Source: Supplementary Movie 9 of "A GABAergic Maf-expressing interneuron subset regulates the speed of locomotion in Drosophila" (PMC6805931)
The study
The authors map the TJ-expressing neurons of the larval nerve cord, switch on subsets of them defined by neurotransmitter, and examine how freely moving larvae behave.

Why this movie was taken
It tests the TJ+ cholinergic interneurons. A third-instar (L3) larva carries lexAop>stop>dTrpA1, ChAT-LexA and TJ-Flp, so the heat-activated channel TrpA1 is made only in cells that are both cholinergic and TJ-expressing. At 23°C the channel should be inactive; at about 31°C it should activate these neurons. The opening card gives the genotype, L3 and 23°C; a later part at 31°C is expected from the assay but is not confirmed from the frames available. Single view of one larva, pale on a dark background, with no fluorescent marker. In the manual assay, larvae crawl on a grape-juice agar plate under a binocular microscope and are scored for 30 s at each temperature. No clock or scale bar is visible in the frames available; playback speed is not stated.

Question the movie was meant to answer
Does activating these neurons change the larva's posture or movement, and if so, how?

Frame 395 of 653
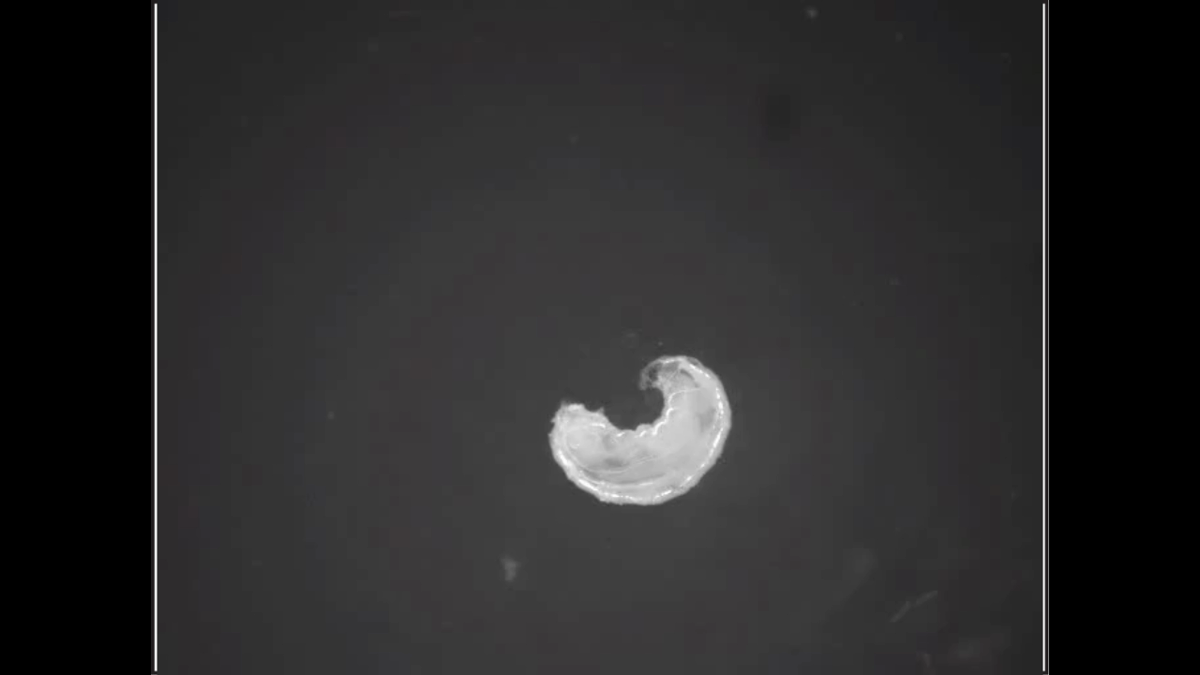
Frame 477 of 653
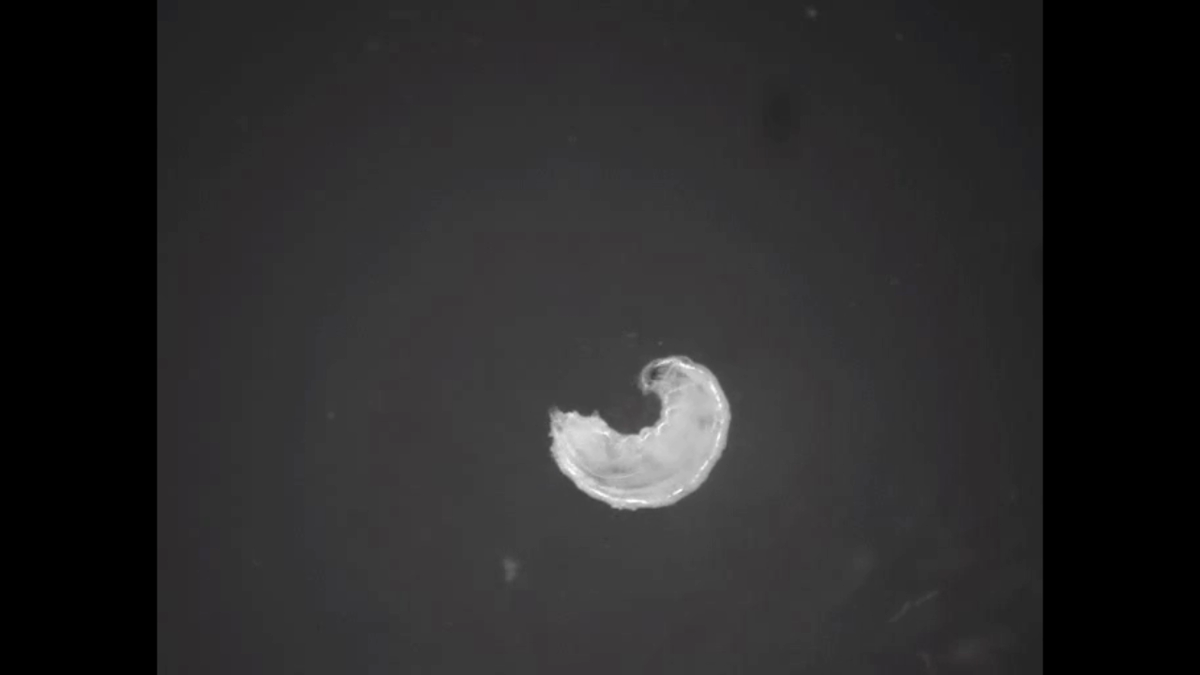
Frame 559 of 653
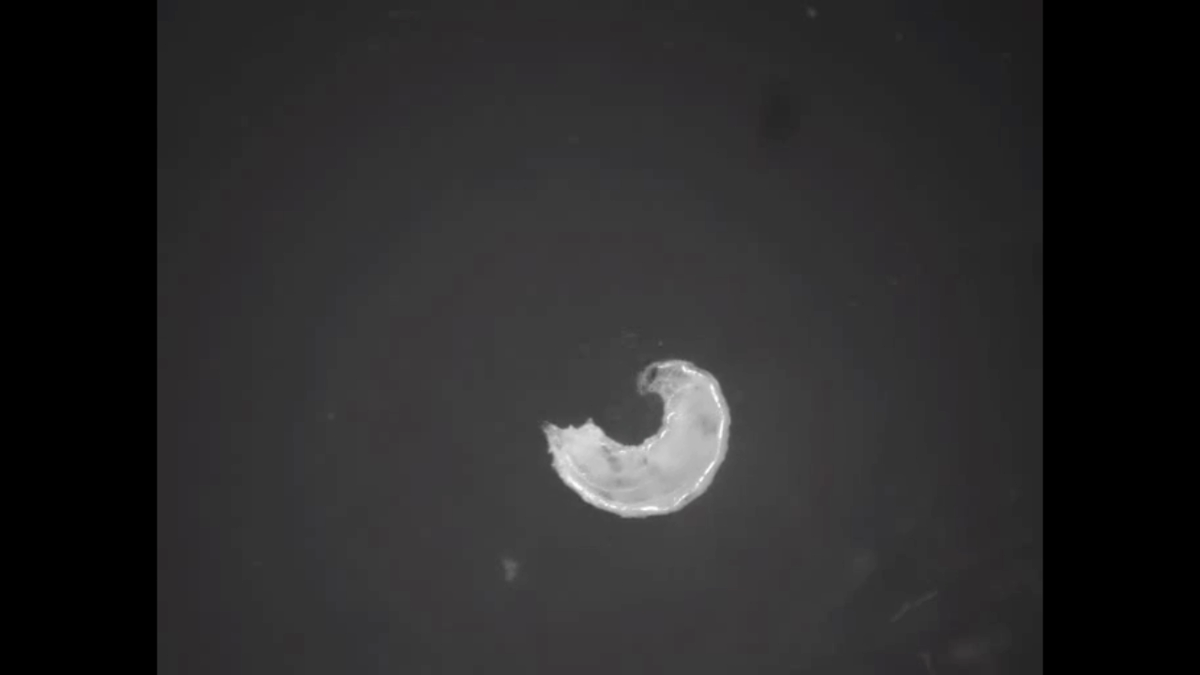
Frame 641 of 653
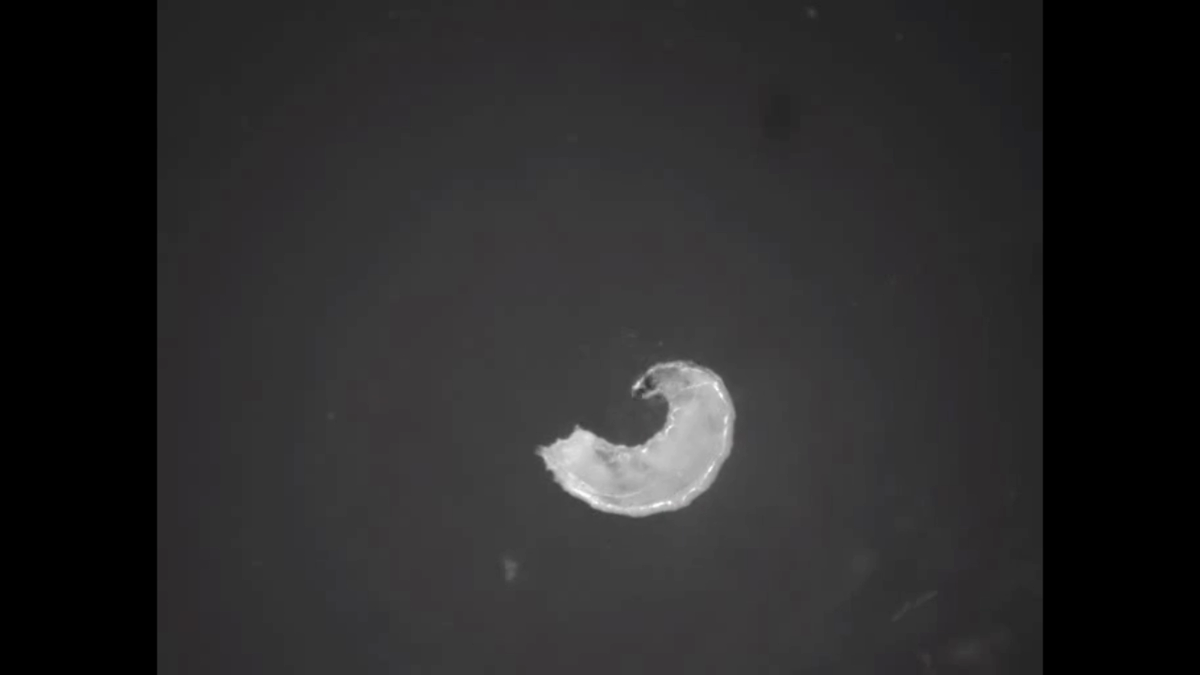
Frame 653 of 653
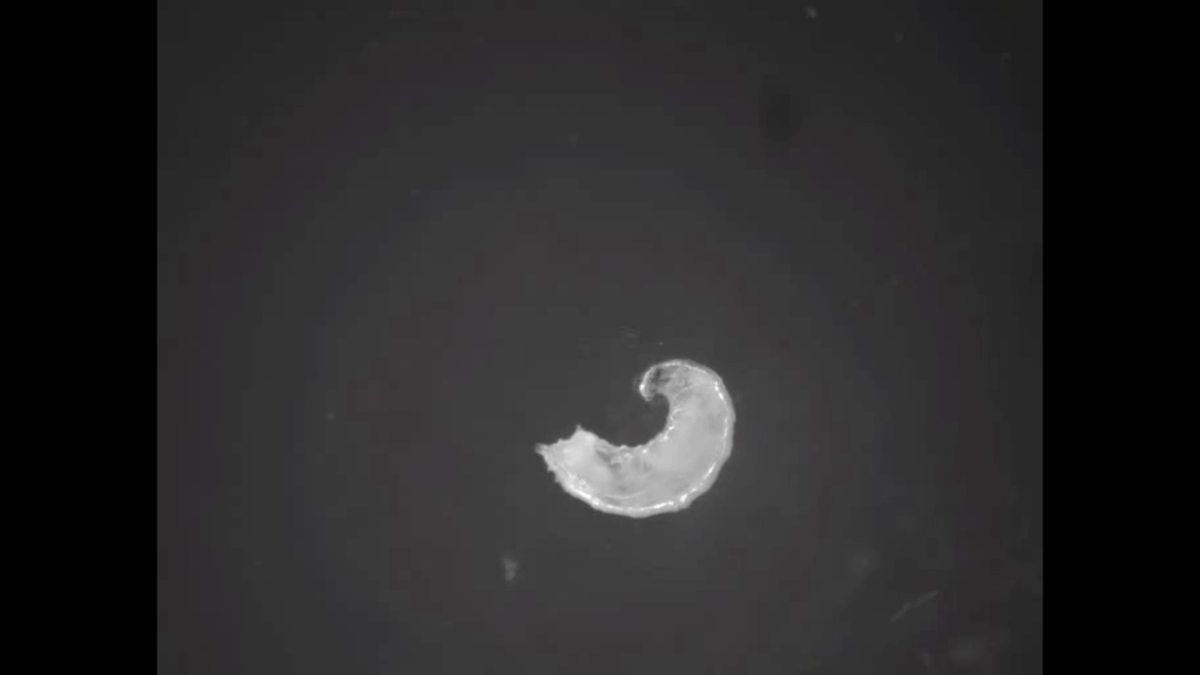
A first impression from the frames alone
The tail keeps a slow draw-in and re-extend rhythm that never becomes a trunk wave. Seen: the tail end alternates between rounded and pointed. In the sampled frames it is drawn in near 541, 578 and 615 and extended near 559, 597 and 634, roughly one cycle per 35–40 frames. Baseline strides came roughly every 15–20 frames, though playback speed may differ and time skips are likely in the baseline segment. The outer wall of the front half hardly moves during these cycles. Established: forward crawling waves start at the tail. Inference: wave initiation may survive, perhaps slowed, while propagation fails, so the two steps may be separable. Alternatives are a separate terminal behaviour, such as defecation or spiracle movement, or a curled trunk that cannot pass a wave on mechanically.

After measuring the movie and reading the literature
Curled, "immobile" fly larva still pulses its tail
In the one curled fly larva shown after heat-activation of a group of nerve-cord neurons, the tail was drawn in and let out again six times while the animal went nowhere; whether this is a stalled crawl or only a local tail movement cannot be told from the video.

Heating a larva whose TJ-positive cholinergic interneurons carry TrpA1 locks it into a ventral crescent. The paper calls such animals continually immobile. This one goes nowhere, but its tail is not still.

What is seen: six tail draw-ins in one larva, at frames 433, 481, 509, 543, 573 and 615, each 7-27 px and followed by re-extension. The background is flat and the shape change is plain in zoomed frames. Spacing averages 36 frames but ranges from 28 to 48, so the movement is recurrent rather than a strict rhythm. A driverless control at 31°C strides about every 13 frames; the tail repeats about 2.8 times more slowly, if playback is equal.

What is not settled: whether the movement travels up the trunk. The tests that matter came out against a firm answer. The flow method gives zero lag in ordinary crawling, so it cannot certify a wave or its absence. The event-locked wave test is not significant (p=0.07 and 0.14), simultaneous motion fits as well or better, and only one event of six prefers a headward slope. On the other side, outer-wall motion trails the tail by 2 frames nearby, 8 at 80-100° and 16-18 at 130-160°, and four events of six contain delayed forward motion. In two of those four it coincides with tail re-extension, which passive recoil would also give; in another, the front wall moves before the tail. The inner wall shows no significant lag past 100°.

Weak crawl attempts (about 40%) and a local tail contraction with passive spread (about 40%) are therefore close to tied. The first reader's idea, intact initiation with failed neural propagation (about 12%), is untested: it needs cord recordings without the mechanical constraint. Defecation is unlikely, with a 38-s cycle against about 1.6-2.7 s here, estimated from strides and Fig. 4f.

Repeats could not be tested: both same-genotype movies are outlines. Two movies of broader TJ activation in first-instar larvae show end movements under 2 px, but stage and driver differ.

The paper passages, Fig. 4 and searched supplements do not report the tail movement. The nearest opened paper shows posterior activity without a following wave in isolated cords; ventrally contracted larvae that attempt to crawl and waves halted midway are also known. What remains new is one intact larva with recurrent tail movement during this activation, a modest new case of a known kind.

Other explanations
(1) Local tail contraction with passive hydraulic or elastic shift of the rest: about 40%. For: broad simultaneous radius change, zero-slope fit as good or better, and in 573 and 615 the forward trunk motion coincides with tail re-extension, about half a cycle after draw-in, as recoil would give. Against: the ordered short lags at 60-100° in 433 and 481 (2 of 6).
(2) Rear initiation intact, neural propagation blocked (first reader): about 12%. For: motion largest at rear. Against or untested: no neural recording; curl is a mechanical confound; possible partial spread.
(3) Defecation or spiracle movement: about 6%. Defecation repeats every 38 s at 25°C (PMC4244571), against about 1.6-2.7 s here by stride calibration; no expelled material noticed. Spiracle movement not tested.
(4) Artefact: about 2% for the tail motion (background near zero; no repeated frames in the 31°C clip). Compression may contaminate the sub-pixel trunk signal.

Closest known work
Nearest: PMC4637366 (opened). In isolated larval cords, 23 ± 24% of synchronous posterior activity was not followed by a wave. Same: rear activity without a full wave. Differs: spontaneous, no body, neural recording. Left as new: only that a tail movement recurs in one intact larva curled by TJ+ cholinergic activation.
PMC4938655 (opened): TrpA1 ventral-contraction class, some stuck, others with bouts followed by attempts to crawl. Same posture; no tail kinematics in the passages read.
PMC4829418 (opened): local GDL activation halts a wave, so initiation and propagation were already shown separable, with other neurons.
PMC4244571 (opened): 38-s defecation cycle.
PMC3247229, PMC3616270, PMC10409504: search listings only, not opened.

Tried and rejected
Material-point tracking discarded: points wrapped onto the empty inside of the curl. Windowed brightness correlation was step-like and noisy; its lags are not used. Replaced by TV-L1 flow. Positive control for wave lag failed. Event-locked wave test not significant. Head-tip tracking too noisy to count. Length-based stride detection unreliable; tail-speed peaks used instead. My first draft put crawl attempts at 55%; the zero-slope fits, the re-extension timing and the early motion in event 481 lowered this.

